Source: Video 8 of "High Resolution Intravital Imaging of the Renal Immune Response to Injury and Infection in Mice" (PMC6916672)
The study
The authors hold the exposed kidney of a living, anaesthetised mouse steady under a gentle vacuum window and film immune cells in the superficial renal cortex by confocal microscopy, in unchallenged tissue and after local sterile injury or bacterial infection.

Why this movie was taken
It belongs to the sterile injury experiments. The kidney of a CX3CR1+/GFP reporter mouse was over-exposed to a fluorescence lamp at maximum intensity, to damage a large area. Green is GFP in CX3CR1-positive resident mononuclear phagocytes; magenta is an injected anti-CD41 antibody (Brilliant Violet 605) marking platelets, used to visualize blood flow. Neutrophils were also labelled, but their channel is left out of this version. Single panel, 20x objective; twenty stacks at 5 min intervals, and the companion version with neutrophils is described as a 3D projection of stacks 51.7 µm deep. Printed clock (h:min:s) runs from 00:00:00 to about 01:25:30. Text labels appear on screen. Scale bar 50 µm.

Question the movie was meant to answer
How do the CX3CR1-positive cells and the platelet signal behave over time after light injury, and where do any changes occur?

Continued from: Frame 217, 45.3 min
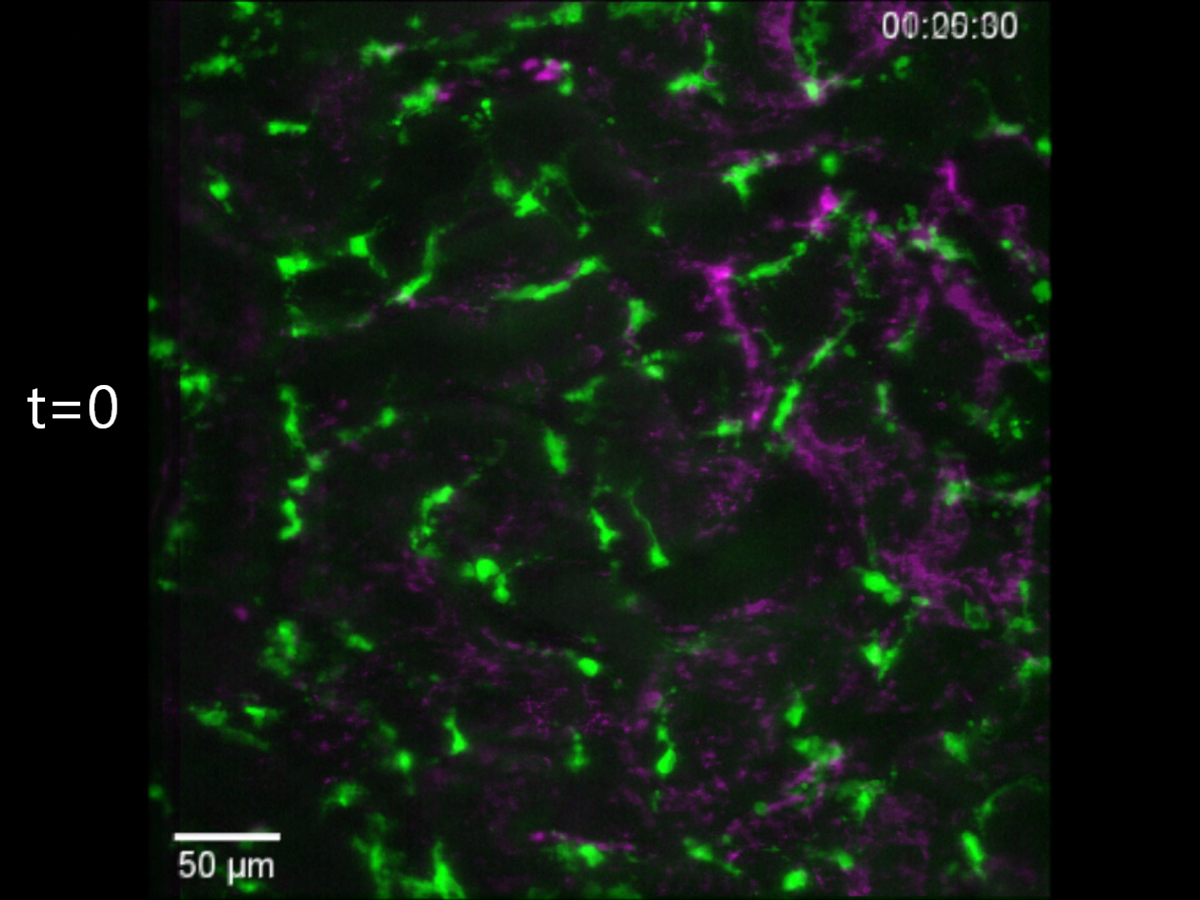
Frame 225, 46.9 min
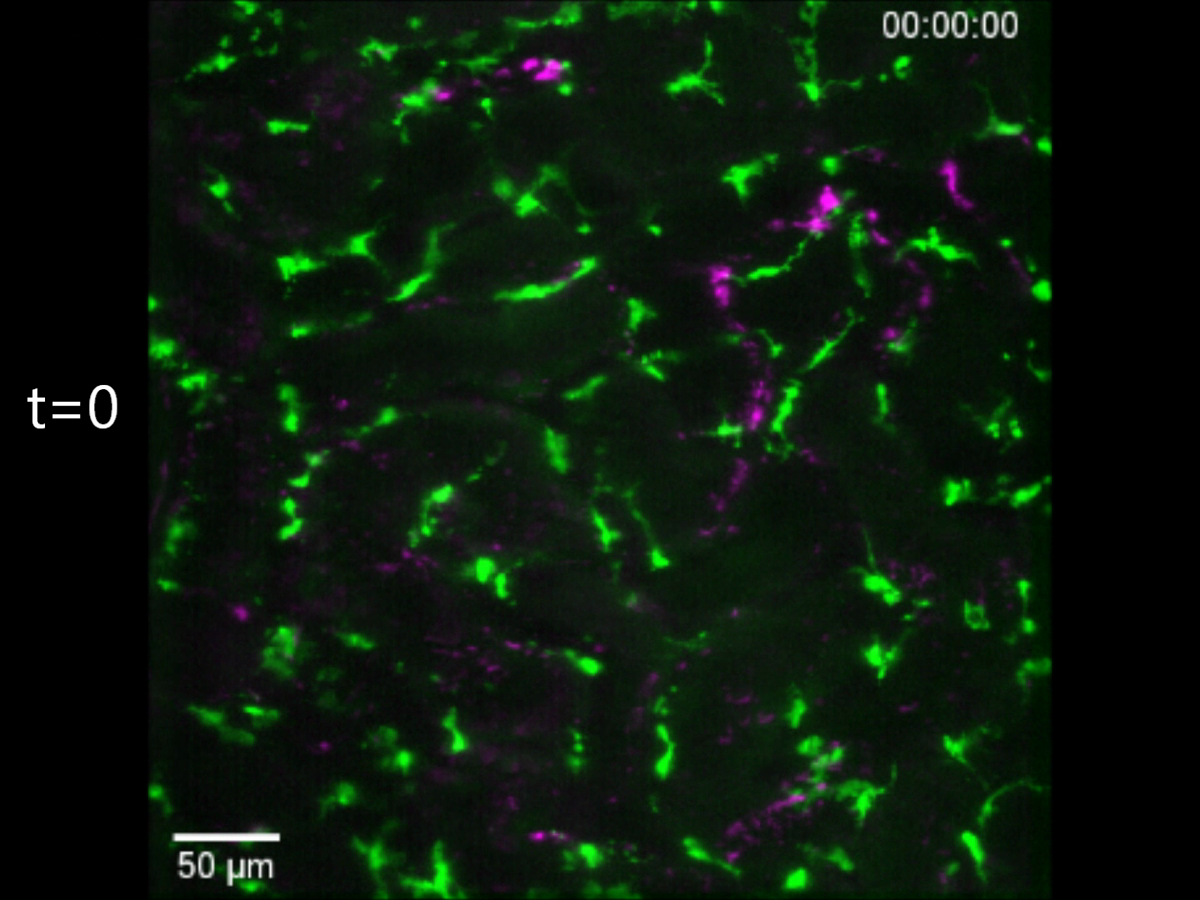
The kidney itself does not change over this interval: the last stack fades out completely and the starting stack returns at 00:00:00, so the CD41 loss is not clot dissolution.

The clean starting state shows two ways in which clots grew. Along the inner vessel, and in the strand parallel to the outer band, platelets already sat in separate clumps, probably caught on endothelium hurt by the lamp before filming. Later growth there partly filled the gaps between them, which refines my earlier description of the inner clump simply extending. The outer band and lower deposit, by contrast, arose where there were only scattered specks, so they needed no large clump visible beforehand.

A branched phagocyte is intact where the outer band later forms, supporting injury-linked fragmentation. However, beaded or clustered GFP was already present at the lesion's outer edge and in a chain far from it, so beading alone does not prove new death.

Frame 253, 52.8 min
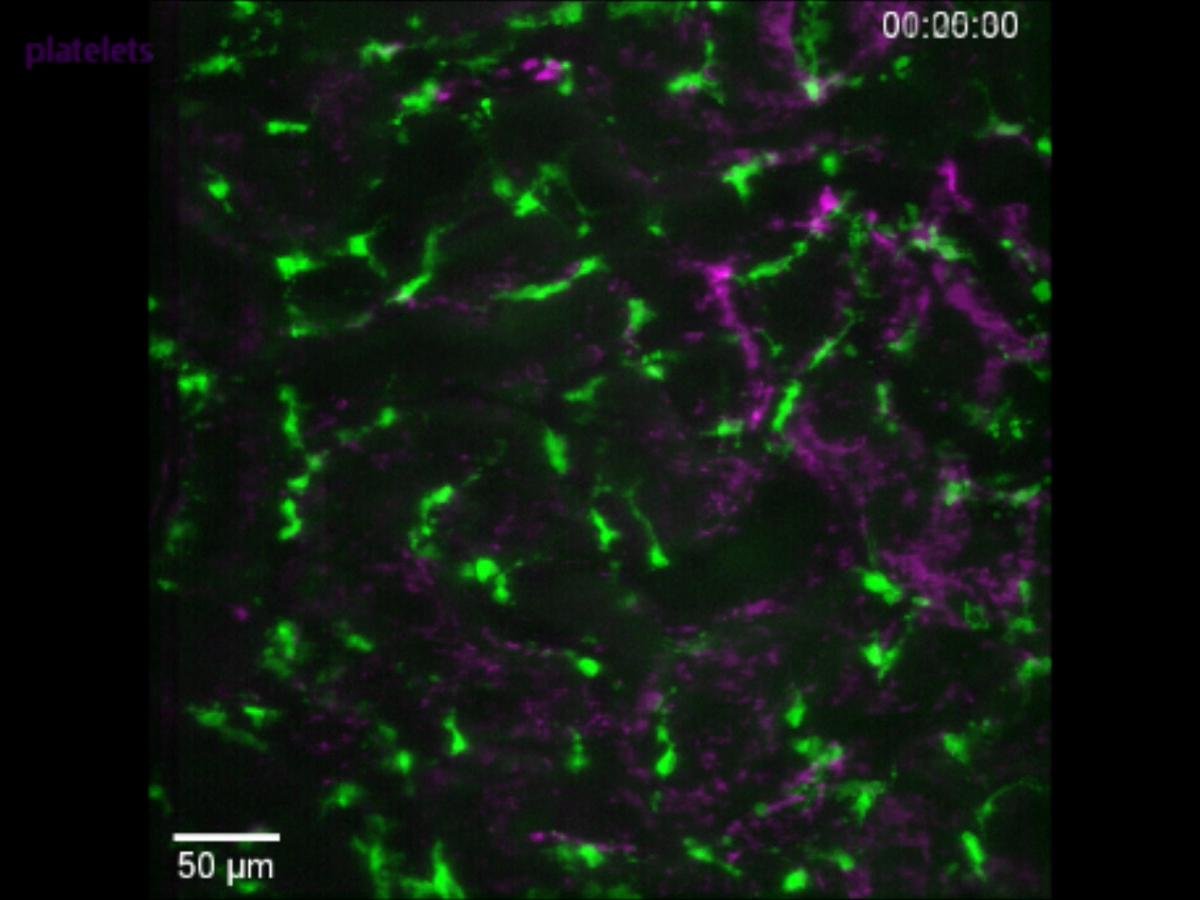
The kidney is not depositing these platelets in real time: the starting stack is held, then dissolves into a later one, so the speed of the CD41 rise has no biological meaning. The superimposed second clock is hard to read, but the platelets and cells emerging through it match the final 01:25:30 stack, so the blend compares the start with the endpoint.

The blend sets where platelets began against where they collected. New CD41 fills the outer band, the lower deposit and the vessels flanking a phagocyte above the lesion, and lies between clumps along the inner vessel. A finer network also surrounds tubules beyond the lesion. This fits capture on injured endothelium plus weaker trapping in connected capillaries.

Most phagocyte bodies coincide in both stacks, including those beside the clots, again supporting a fixed network without convergence. GFP-CD41 overlap here may mix two times, so it cannot show contact or uptake.

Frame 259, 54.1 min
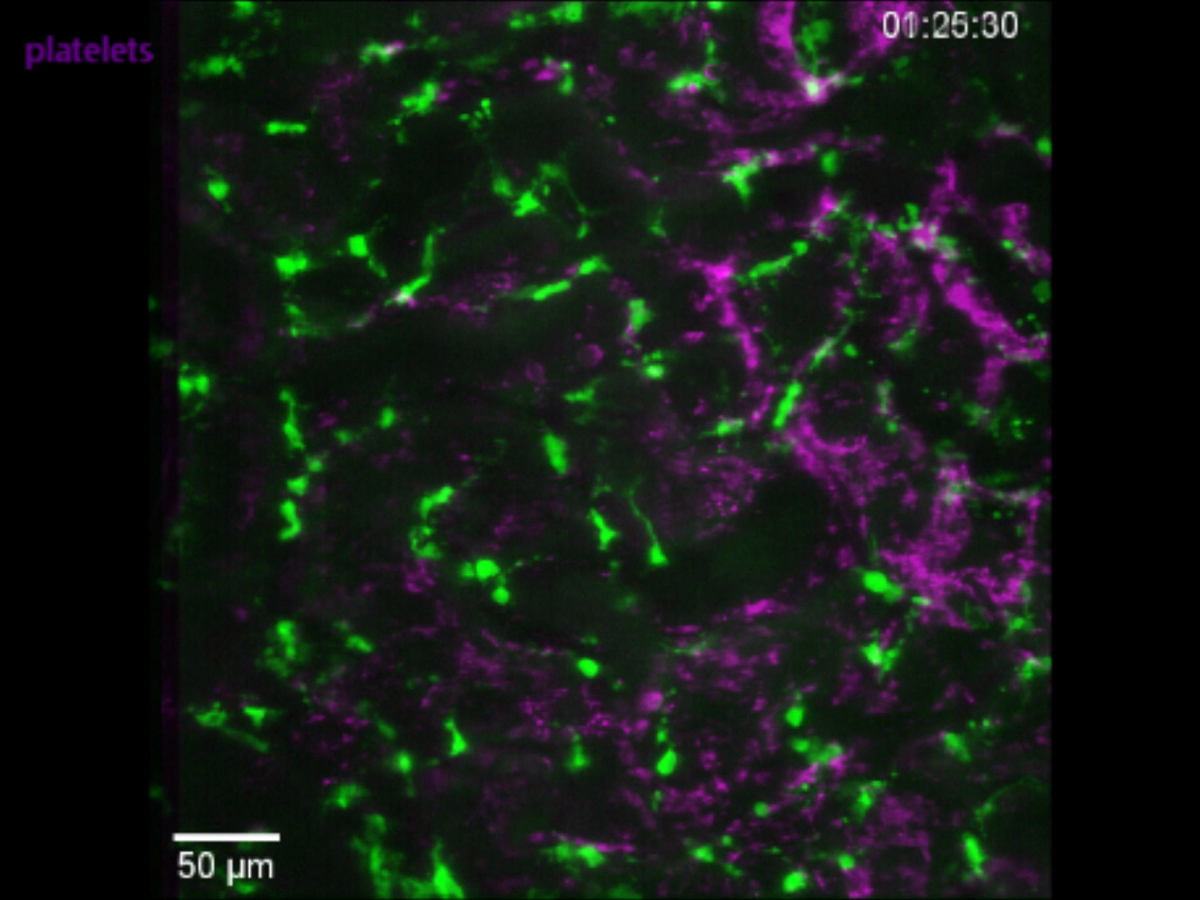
These deposits are mainly the platelets still held in the injured vessels at the end of filming: the dissolve now favours the 01:25:30 stack, with a fading contribution from the start. The CD41 rise over this interval is therefore editing, not fresh clotting.

At 85 minutes the outer band is dense, the lower deposit is broad and granular around a presumed tubule, and the inner vessel still carries CD41 along much of its length, although leftover starting clumps could be filling its gaps. Platelets seem stably anchored, probably to damaged endothelium and one another, with no sign of general clearance, although flow is not shown. Finer CD41 still surrounds tubules beyond the lesion.

Beside the outer band, the branched GFP strand from the start gives way to specks, consistent with local phagocyte fragmentation. Elsewhere, some processes are shorter or fainter, but most bodies remain in place, without gathering at the clots.

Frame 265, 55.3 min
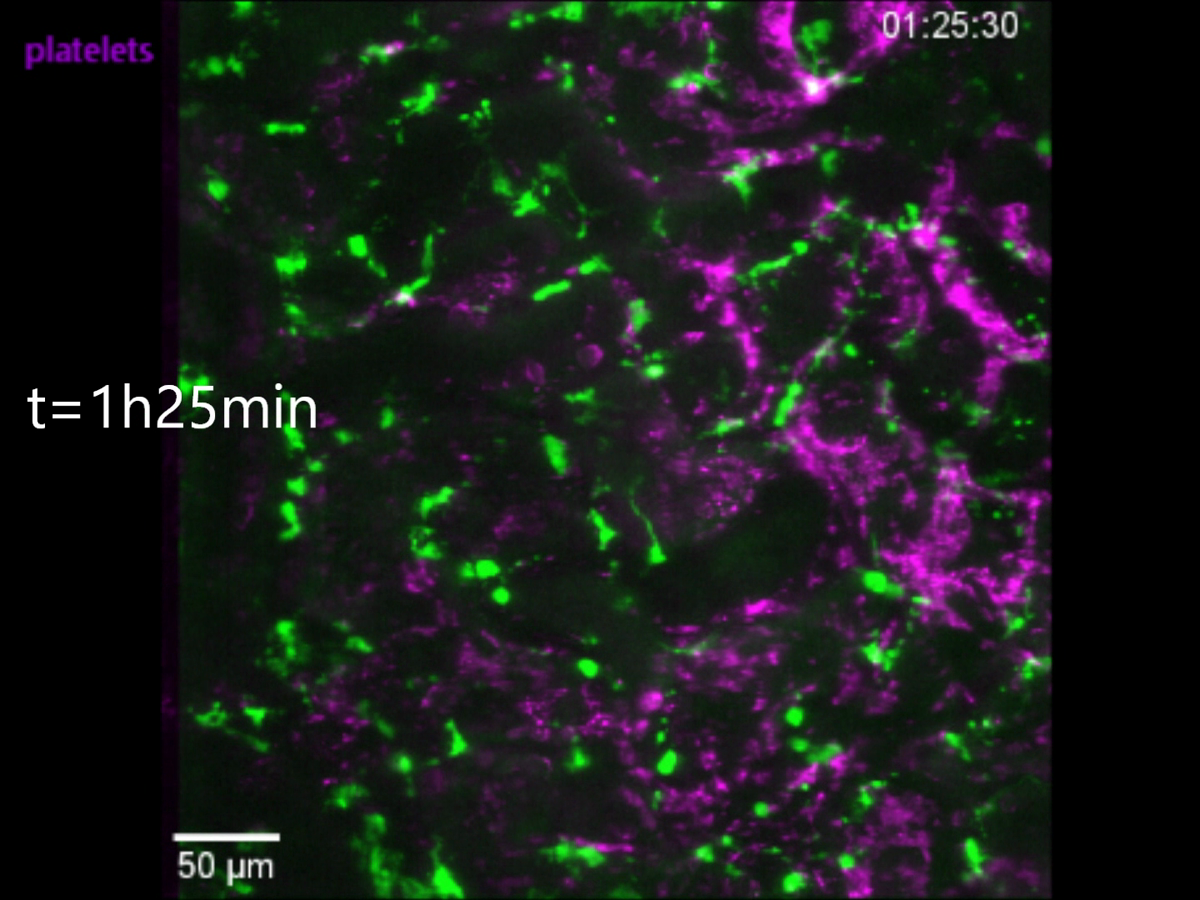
The kidney is not changing here: the clock stays at 01:25:30 while the last trace of the starting stack fades out and the authors mark the endpoint. The slightly sharper CD41 is therefore not new platelet capture.

Without the starting signal, the inner vessel's platelets form a chain of clumps with gaps, as in the earlier remodelling. Contraction or shedding could both break up a clot this way. The outer band and the granular lower deposit remain dense, so most captured platelets are still anchored in the injured vessels.

Some phagocytes also look more broken up without the overlap. One elongated cell inward of the lesion resolves into two pieces, and a slender one beside the inner clot looks beaded, consistent with fragmentation or thinned processes, though a focal shift could contribute. Most bodies remain dispersed, not gathered on the clots.

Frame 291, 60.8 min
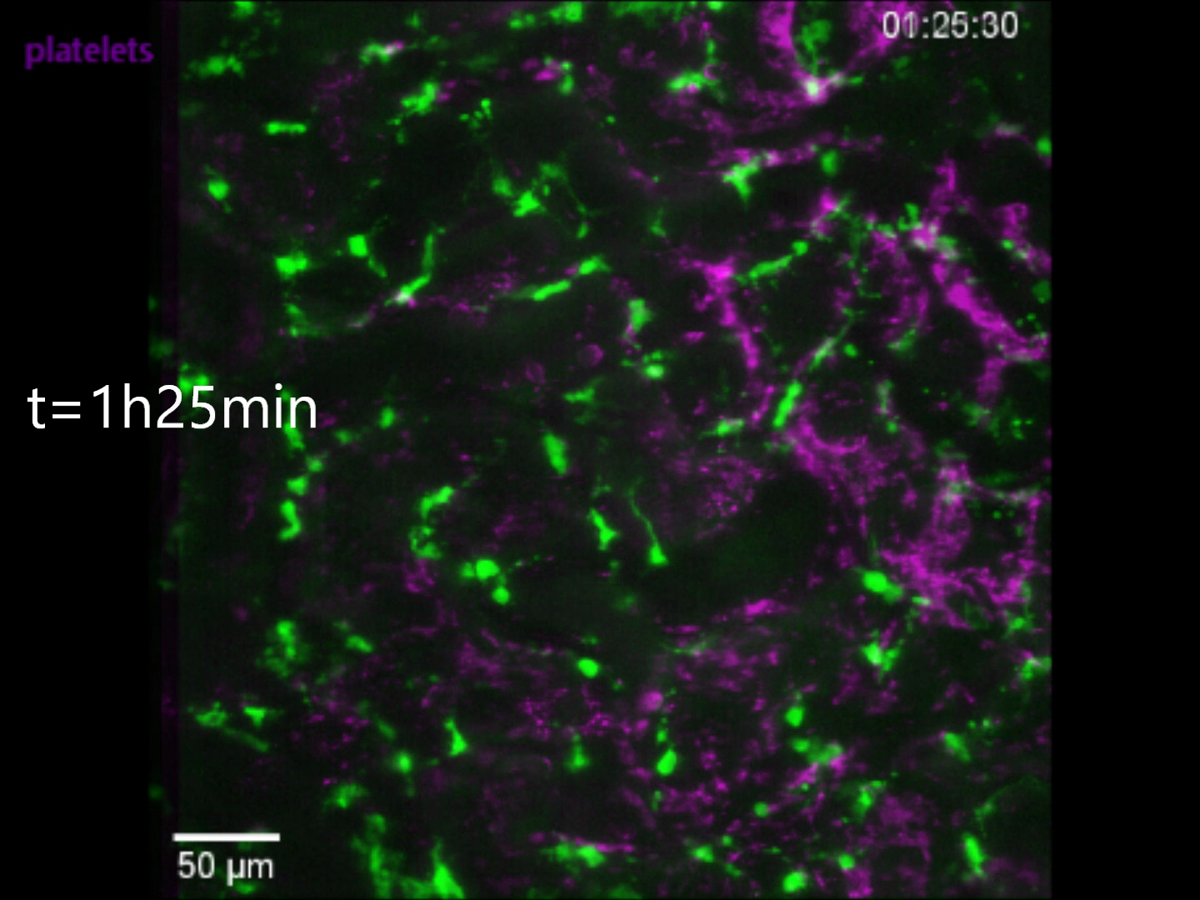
The kidney shows no new biology here: the final stack is held at 01:25:30 with platelets and phagocytes unchanged, then begins to dissolve into another stack. The fall in CD41 across the outer band and lower deposit, along with the fading platelet label, is therefore editing and not platelets detaching.

The incoming stack is probably an early one, though its clock is unreadable: CD41 in the inner vessel dims less than in the outer band, and a small platelet clump far from the lesion reappears, as in the earlier blend with the start.

The elongated phagocyte inward of the lesion, which ended as two pieces, looks continuous again as the two stacks overlap. This supports its having been one cell whose middle was later lost or thinned, or left the imaged depth. New GFP also emerges among the specks below the outer band, while most other bodies coincide, again favouring local phagocyte disruption within a stationary network.

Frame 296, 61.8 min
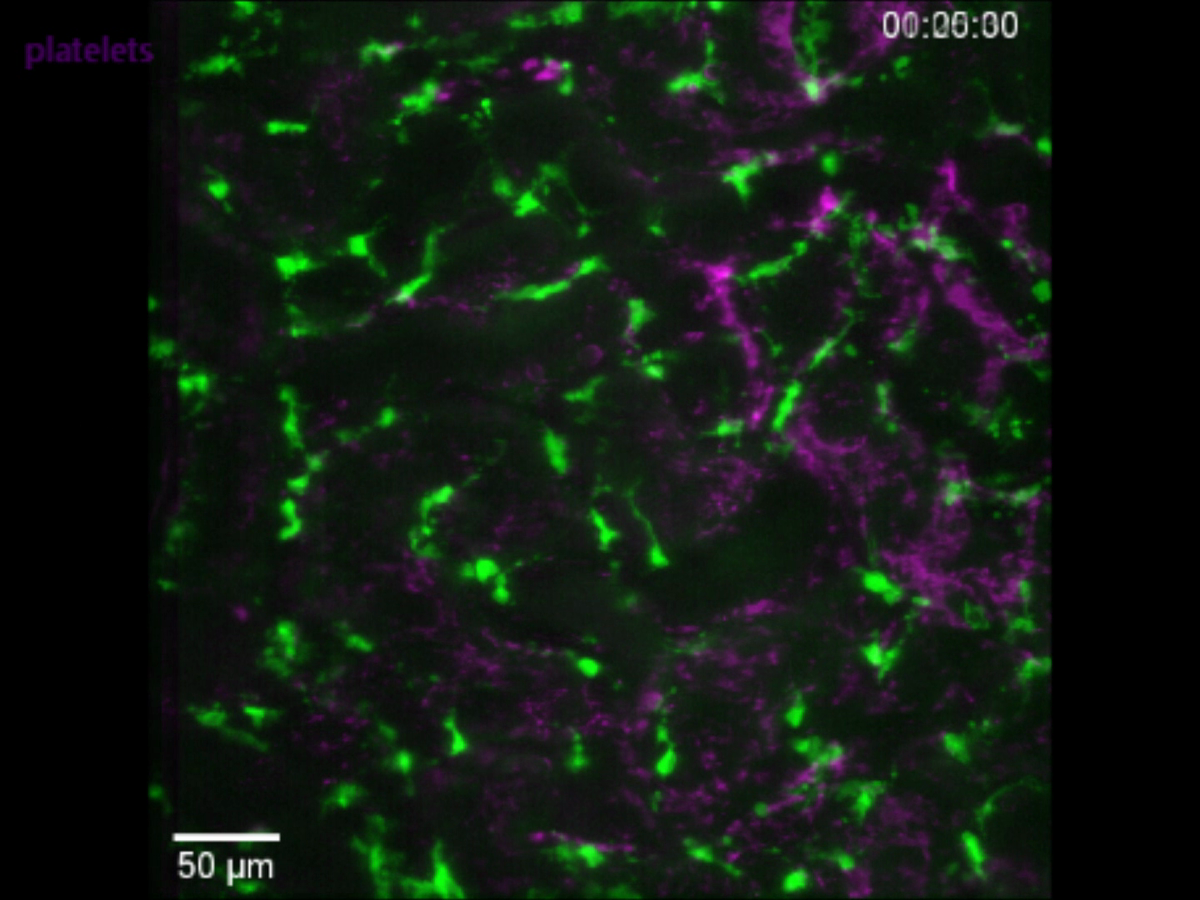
The kidney is not changing here: the last stack is dissolving into the first, with 01:25:30 and 00:00:00 now superimposed. This supports my guess that the incoming stack is an early one, and the falling CD41 is not platelet release.

The overlap shows which platelet sites lasted. CD41 fades across most of the outer band and the lower deposit, which filled after the start, but stays bright in the inner vessel and at a few compact spots near the band's upper end. Platelets probably sat at those spots at both times, so they may be early adhesion sites.

The phagocyte beside the lower deposit regains a faint upward process, supporting my earlier suggestion of retraction, though a focal shift remains possible. The beaded GFP chain far from the lesion coincides in both stacks, so its form was stable for about 85 minutes and is probably not progressive death. Most other bodies also coincide, again without convergence on the clots.

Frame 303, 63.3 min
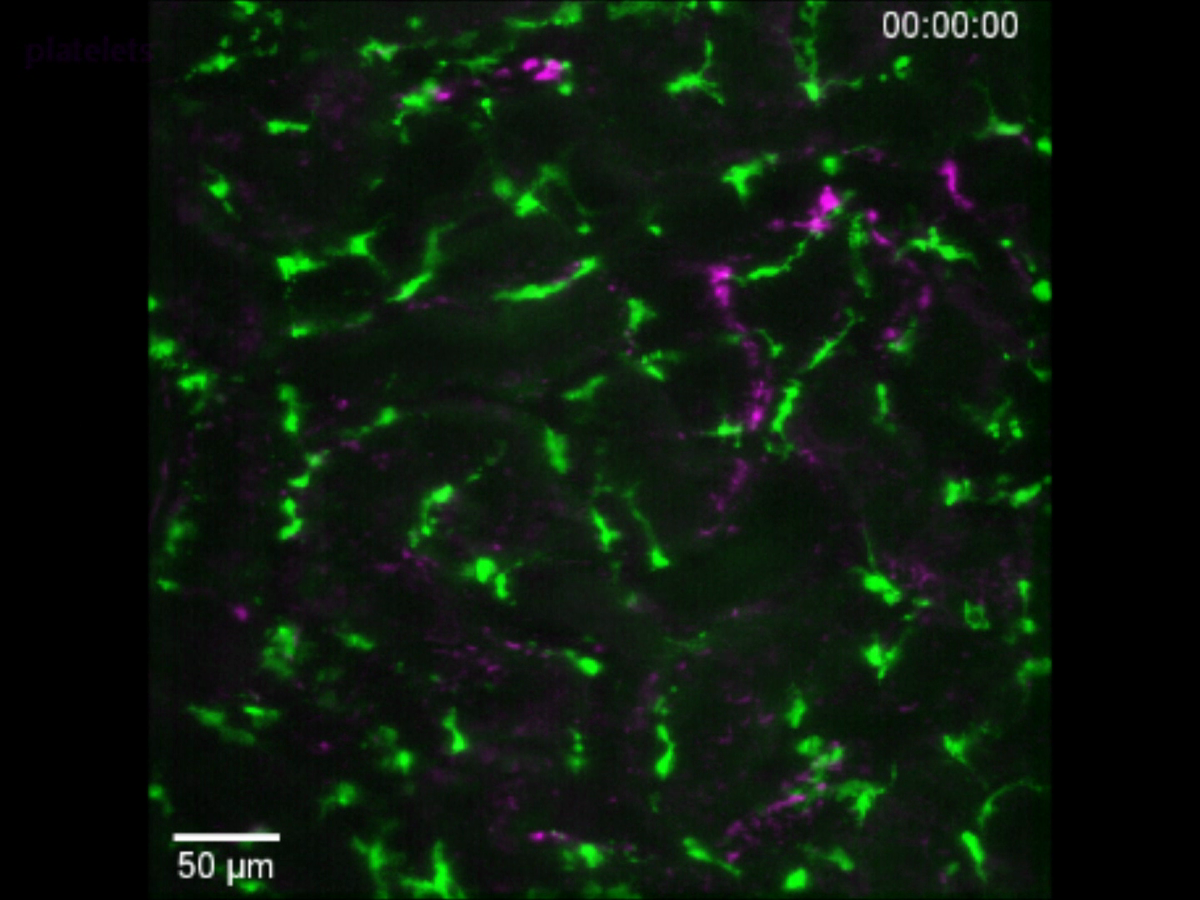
The kidney is not changing here: the final stack fades out and the starting stack returns at 00:00:00, so the loss of CD41 from the outer band and lower deposit is not clot clearance. A faint haze of end-stage CD41 still lies along the outer band and around the presumed tubule below the inner vessel.

The nearly restored starting tissue helps explain the GFP-CD41 overlap. Phagocytes above the lesion and beside the lower outer edge carried CD41 over their bodies in the blend, but here the same cells show almost none. Platelets therefore probably accumulated in vessels beside phagocytes already in place, rather than phagocytes moving to the clots. Contact or uptake remains unproven.

Clumped platelets already extend below the inner vessel, along the edge of a presumed tubule, so part of the later connecting deposit probably grew on an early adhesion site. The branched phagocyte at the outer band and the elongated one inward of the lesion are both continuous again, supporting local disruption after filming began, though a focal shift could contribute.

